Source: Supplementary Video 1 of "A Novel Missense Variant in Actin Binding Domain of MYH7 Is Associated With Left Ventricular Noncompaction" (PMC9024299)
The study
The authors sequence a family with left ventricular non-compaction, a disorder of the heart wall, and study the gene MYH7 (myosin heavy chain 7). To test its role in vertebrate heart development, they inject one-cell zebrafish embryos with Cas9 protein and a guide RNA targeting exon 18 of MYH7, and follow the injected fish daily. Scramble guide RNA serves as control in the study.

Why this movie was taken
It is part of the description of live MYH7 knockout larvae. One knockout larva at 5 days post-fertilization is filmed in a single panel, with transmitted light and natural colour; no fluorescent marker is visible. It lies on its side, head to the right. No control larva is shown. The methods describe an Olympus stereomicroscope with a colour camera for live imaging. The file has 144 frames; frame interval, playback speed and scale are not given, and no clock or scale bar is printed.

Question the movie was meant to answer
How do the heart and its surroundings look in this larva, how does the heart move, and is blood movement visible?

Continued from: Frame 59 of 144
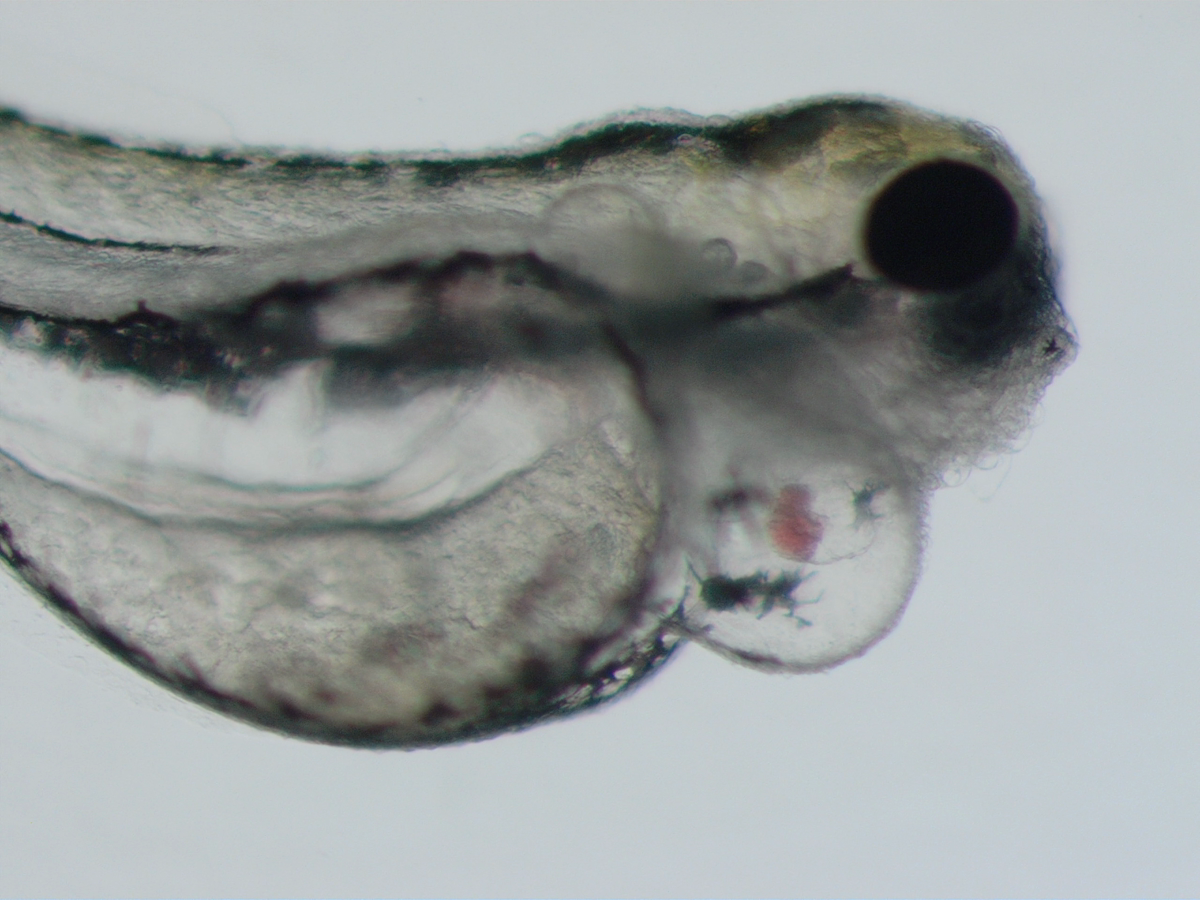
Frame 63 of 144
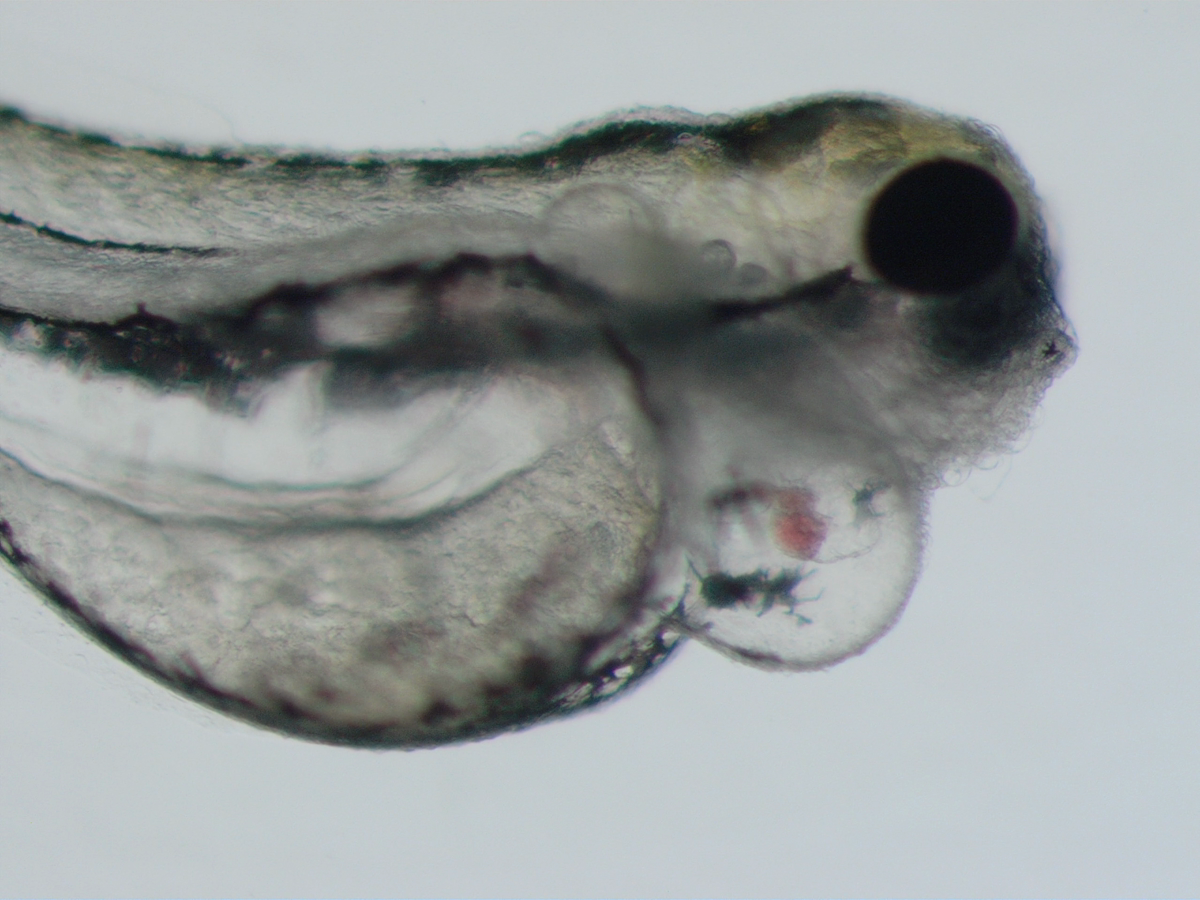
The heart has moved into the filling side of its small stroke, with red cells again occupying the segment toward the yolk. The pool is tall and set apart from the pigmented strand at first and changes little for a frame or two; by the end its upper part reaches across as a bridge of red cells. The simplest explanation is that the inflow segment relaxes and takes blood back, from the adjoining chamber, the veins or both.

The dense lower pool has already sprung back from its jerk toward the yolk in the first frame, before the bridge begins to return, while the neighbouring melanophores barely move. The jerk therefore belongs to the brief moment of contraction and not to the longer empty phase. A tug from a contracting inflow segment that ends quickly would do this, and so would a short twitch of the blood-filled chamber itself.

That pool stays largely filled, and no red cells visibly leave or stream across the yolk. The oedema is unchanged.

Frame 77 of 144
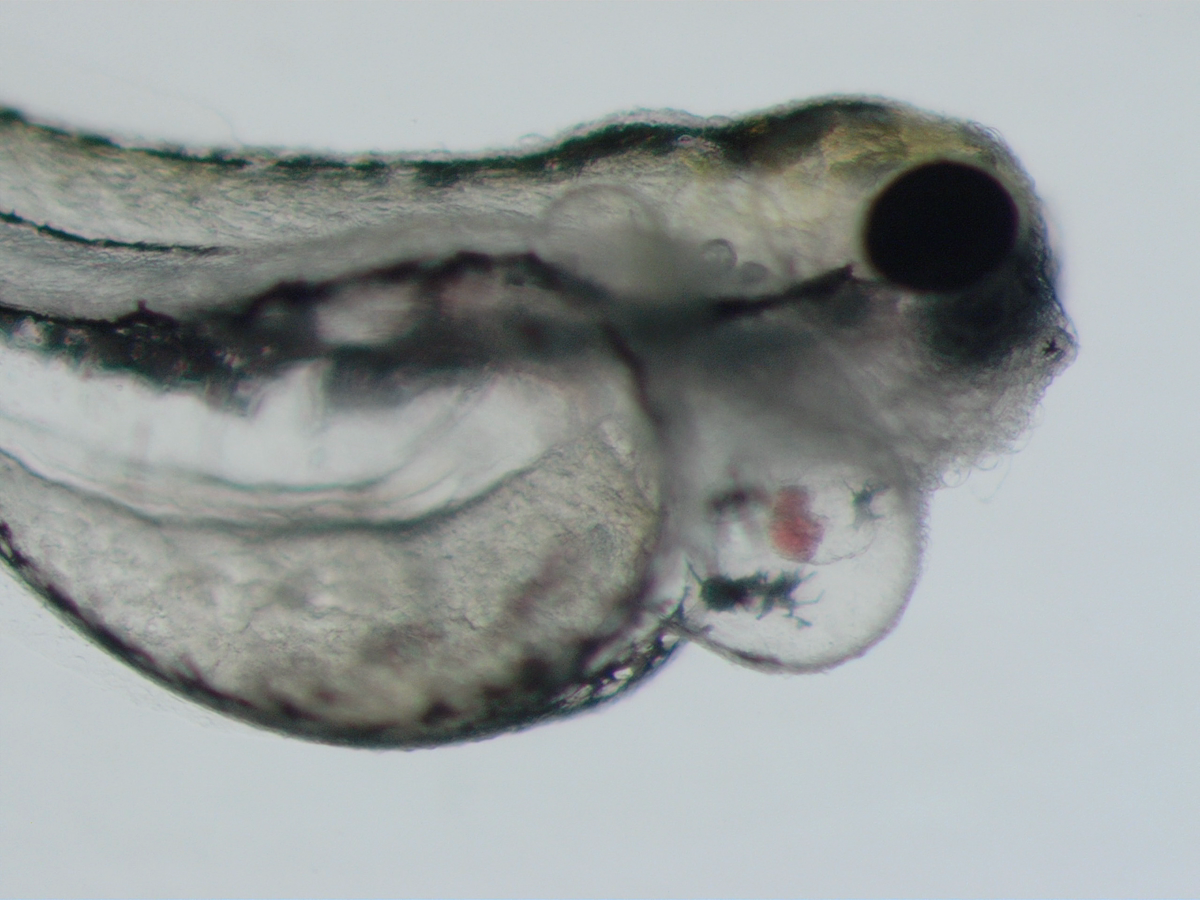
The heart completes about two more small strokes, and their timing suggests that the inflow segment actively squeezes. Its red-cell bridge toward the yolk side clears within two frames on three occasions, but takes roughly three to five frames to return, in keeping with a cycle of about six. Quick emptying and slower refilling fit contraction followed by relaxation, which favours this over my alternative that relaxation of the receiving chamber draws the blood across. Each cycle is covered by only about six frames, so the exact speeds remain rough.

As the bridge breaks, the dense pool jerks toward the pigmented strand and springs back a frame later, while the neighbouring melanophores barely move; the pool then stays slightly fuller through the cleared phase. This repeats on all three occasions and fits a contracting inflow segment that briefly tugs on its neighbour and passes it a few red cells.

The pool itself never empties, and no red cells visibly leave toward the gills or stream over the yolk. Excitation thus remains regular while visible output is absent; the oedema is unchanged.

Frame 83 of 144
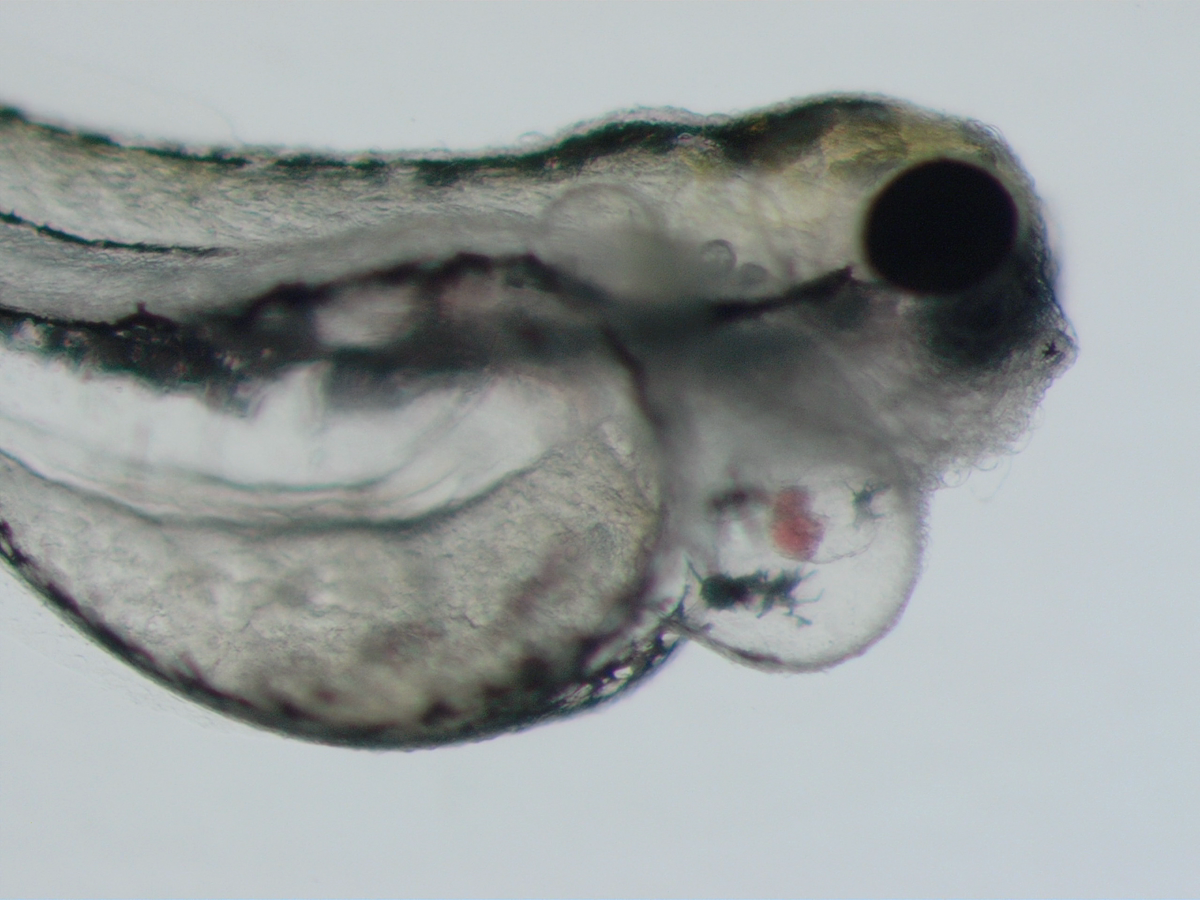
The heart completes one more small stroke and ends in nearly the state it started from. The inflow segment begins empty of visible red cells, with a gap between the dense pool and the pigmented strand. It regains its reddish bridge about halfway through the interval, keeps it for roughly three frames, then loses it between the last two. This abrupt clearing after a longer filled phase strengthens the case for active contraction followed by relaxation and refilling, although the sampling is still coarse and the chamber wall itself cannot be seen.

The full cycle again takes about six frames, so pacemaking remains regular. As the bridge clears, the pool becomes taller again while its dense lower part barely changes, which fits a few red cells being passed into a chamber that does not visibly empty. Their later return probably reflects backflow, but fresh venous filling would look similar. No red cells visibly stream over the yolk or toward the gills, and the oedema is unchanged.

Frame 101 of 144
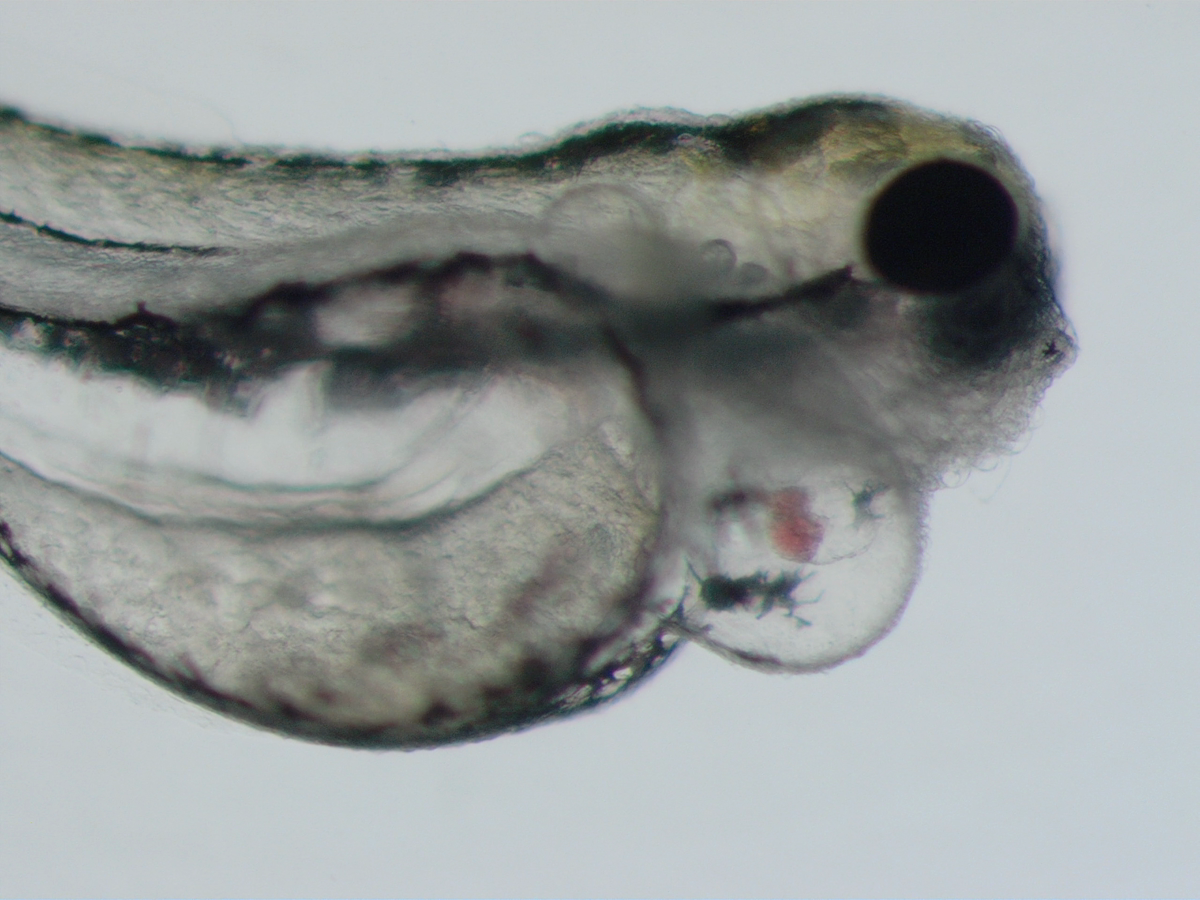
The heart keeps making small, regular strokes without emptying. Over these 18 frames the red-cell bridge forms and breaks three times at intervals of about six frames, and the interval ends as it began, in the frame just after a clearing. The upper pool looks broad and lies close to the pigmented strand there, but the bridge has already gone; this is the moment of contraction, when the whole pool is jerked toward the yolk, and not refilling. In each beat the bridge fills over several frames and breaks within one or two, so active squeezing of the inflow segment still fits best. Pacemaking thus holds its rhythm.

The lasting retention of the lower pool fits weak ejection or backflow, but clotted or stagnant cells could also persist there. No red cells visibly leave toward the gills or cross the yolk, and the oedema is unchanged.

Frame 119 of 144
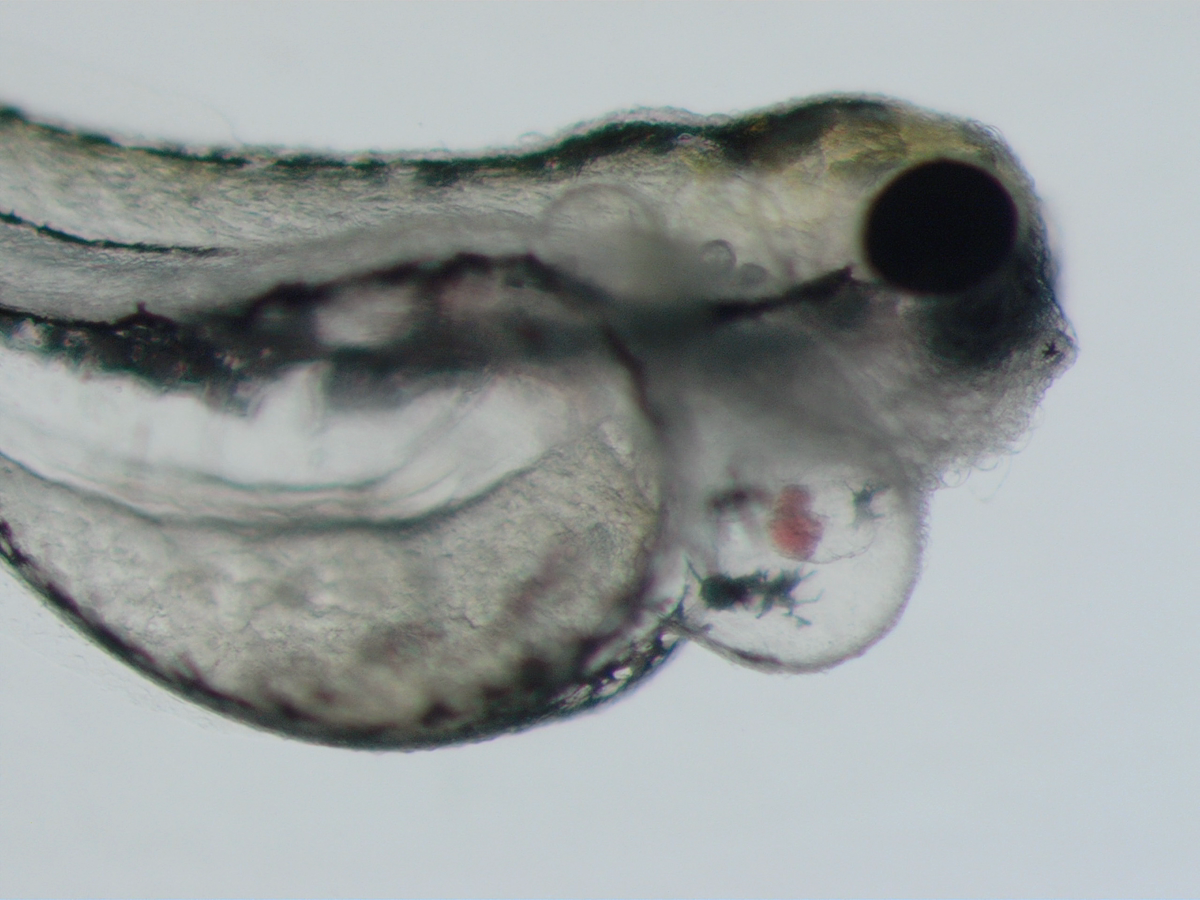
The heart is still making small strokes, and its blood stays inside. It starts with the bridge just broken, then the red cells bridge toward the yolk side and clear three more times, and the end catches another contraction: the upper pool dark and upright, set apart from the pigmented strand, with the inflow segment emptied of its few red cells. The three strokes again fill 18 frames, but not evenly: one comes after about five frames and the next after about seven. A slightly early beat followed by a longer pause would do this, although uneven frame timing could look the same. The dense lower pool changes much less and never empties.

The tissues this heart should supply show no response to the beat. No red cells stream across the yolk, where venous return would normally be seen, and the gut wall and the clear space above the yolk keep their form, with no obvious peristalsis. Electrical pacing thus probably persists without useful output, although pale plasma moving without red cells would be invisible here. The oedema is unchanged.

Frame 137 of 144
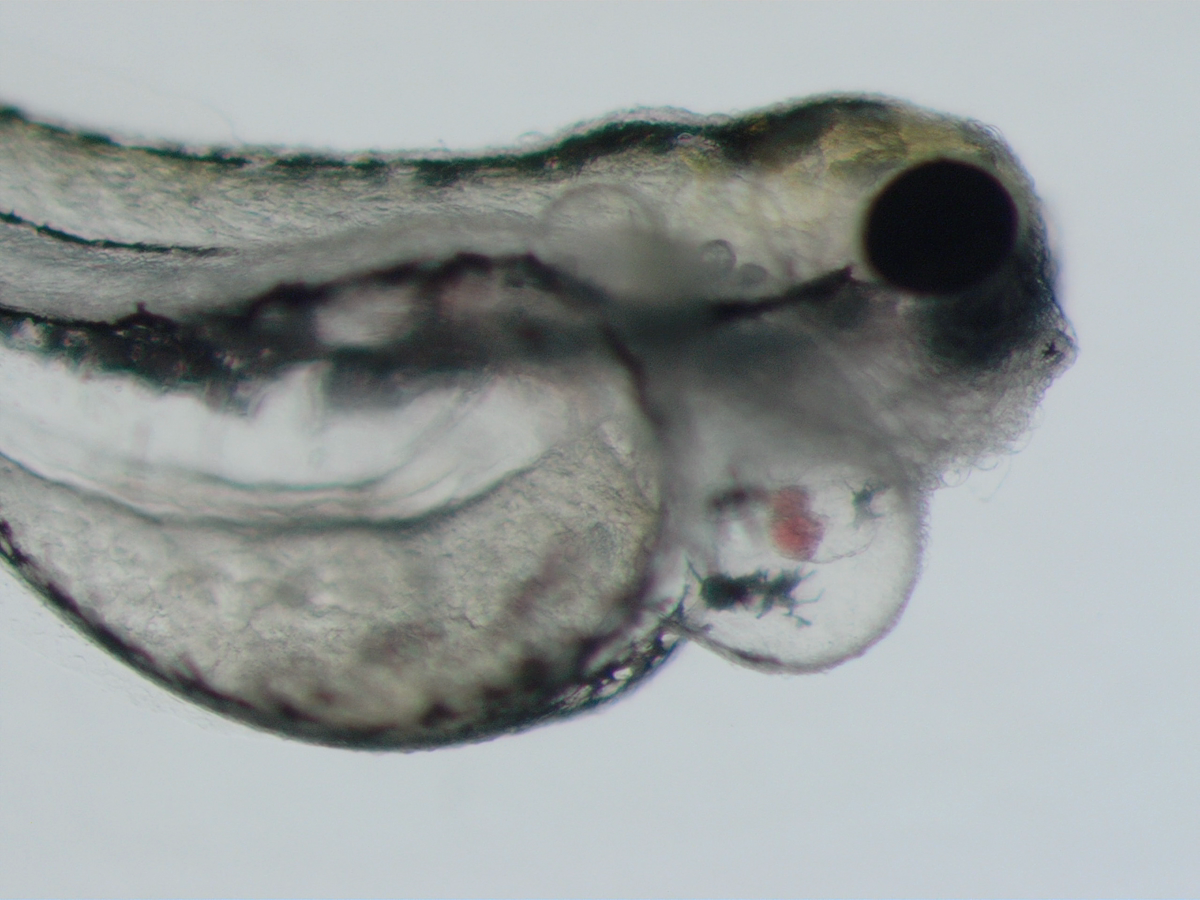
The heart is still making small strokes late in the movie without emptying. Its red-cell bridge fills and breaks three more times at an even six frames or so, and the rhythm has settled after the slightly uneven beats before. The interval starts narrow and upright and ends in the frame where the bridge has just broken: the upper pool is broad above an indented yolk-side edge and the whole pool is jerked toward the pigmented strand. This is contraction of the inflow segment caught midway, not refilling.

The dense lower pool persists and the swing of the upper pool is as large as at the beginning, so the heart shows no sign of tiring or of improving output. Pacemaking and some contractile force probably survive, while ejection is too weak, or backflow too great, to clear the red cells. The yolk surface and gut wall hold their form apart from a marginal shift of the whole larva, with no red-cell streaming. The oedema is unchanged. Without a control, this cannot be attributed to MYH7 loss alone.

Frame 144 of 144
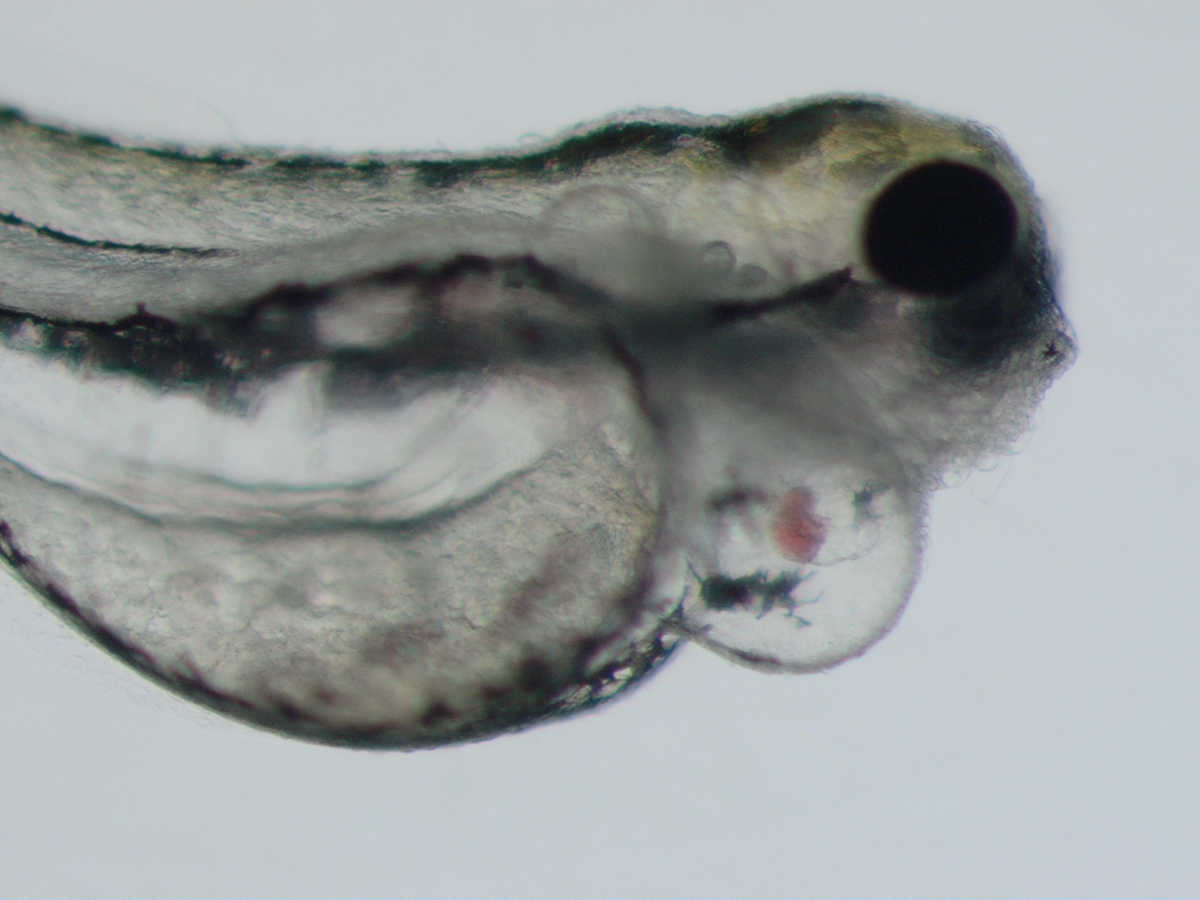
The heart ends the movie still beating, moving a little blood within itself without emptying. It begins cleared, refills its red-cell bridge over about three frames, and breaks it again just before the end, so the inflow segment finishes empty of visible red cells, with the upper pool narrow and upright. As the bridge breaks, the dense lower pool jerks toward the pigmented strand, and by the last frame it has sprung back, while the neighbouring melanophores barely move. This is the same brief movement as in earlier beats and fits the tug between joined segments, although contraction of the blood-filled chamber itself remains possible.

The yolk surface, gut wall and clear space above the yolk show no red-cell streaming or peristalsis, and the oedema is unchanged. Throughout the movie, pacemaking and some contractile force persist without visible output. Weak sarcomeres from MYH7 loss could explain this, but so could valve failure, heart deformation by the oedema, or injection toxicity.

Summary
A zebrafish heart moves blood from veins through atrium and ventricle to the gills and body. Pacemaker cells time each beat, myosin pulling on actin provides force, and valves limit backflow. In this larva, pericardial oedema is already severe at frame 1 and does not visibly change by frame 144. From the start, a bridge of red cells toward the yolk fills and breaks repeatedly: at frames 4 and 12, then at 17–18, three times by frame 36 and three more by frame 54. In all it breaks 24 times. The first interval is long, about eight frames; the rest average six (range about 5 to 7), with one early beat and longer pause between frames 107 and 119. The bridge breaks within one or two frames and refills more slowly, suggesting contraction then relaxation. With each break the pool and the thin-walled pale compartment on its jaw side jerk briefly toward the yolk. Blood passes into the upper pool, then swells the dense lower pool slightly, and returns. The lower pool never empties. Probably a weak inflow segment rocks blood against a chamber that ejects poorly, leaks backward or holds stagnant cells. Chamber identity remains uncertain.

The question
The movie answers the question partly. The heart lies in a swollen, transparent pericardial sac beside a large yolk, with a compact red-cell pool and a pale, walled space beside it (frames 1 and 144). It beats throughout with small strokes and a mostly regular rhythm, best shown in frames 1–18, 18–54 and 57–83. Blood visibly moves within the heart, but no red cells visibly stream over the yolk, toward the gills or along the trunk. This favours ineffective pumping, although pale plasma or out-of-focus flow could be missed. Heart rate, ejection fraction, valve function and wall structure cannot be judged. With one probably mosaic larva and no control, the movie cannot assign the defect to MYH7 loss, although oedema and weak pumping also occur in zebrafish lacking a proposed MYH7 homolog (PMC8783688).

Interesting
1. The bridge and upper pool change strongly each beat, while the haemoglobin signal of the lower pool swings by only about a tenth. The atrium may contract better than the ventricle, or many lower cells may be clotted. I am confident of the difference, but not of its cause. High-speed imaging with chamber-specific muscle and red-cell reporters would separate these.

2. The pale, thin-walled compartment moves with each beat but holds no visible red cells. It could be a ventricle that blood no longer enters, or a stretched outer layer of the heart. I am confident that it moves with the heart, not of its identity. A ventricular muscle reporter would settle it.

3. The yolk remains large, a clear space lies above it, and no inflated swim bladder is obvious. This could reflect whole-body fluid retention, poor yolk use or developmental delay. I am moderately sure of the appearance, but the cause is open. Daily imaging beside scramble controls, yolk measurements and an independent guide with MYH7 rescue would test it.

4. The skin beneath the jaw looks rough, with rounded, bleb-like outlines. Epidermal swelling, cell shedding or injection toxicity could produce this. My confidence is low, since surface debris may contribute. Cell-death staining and membrane-labelled skin in scramble-injected siblings and stable mutants would help.

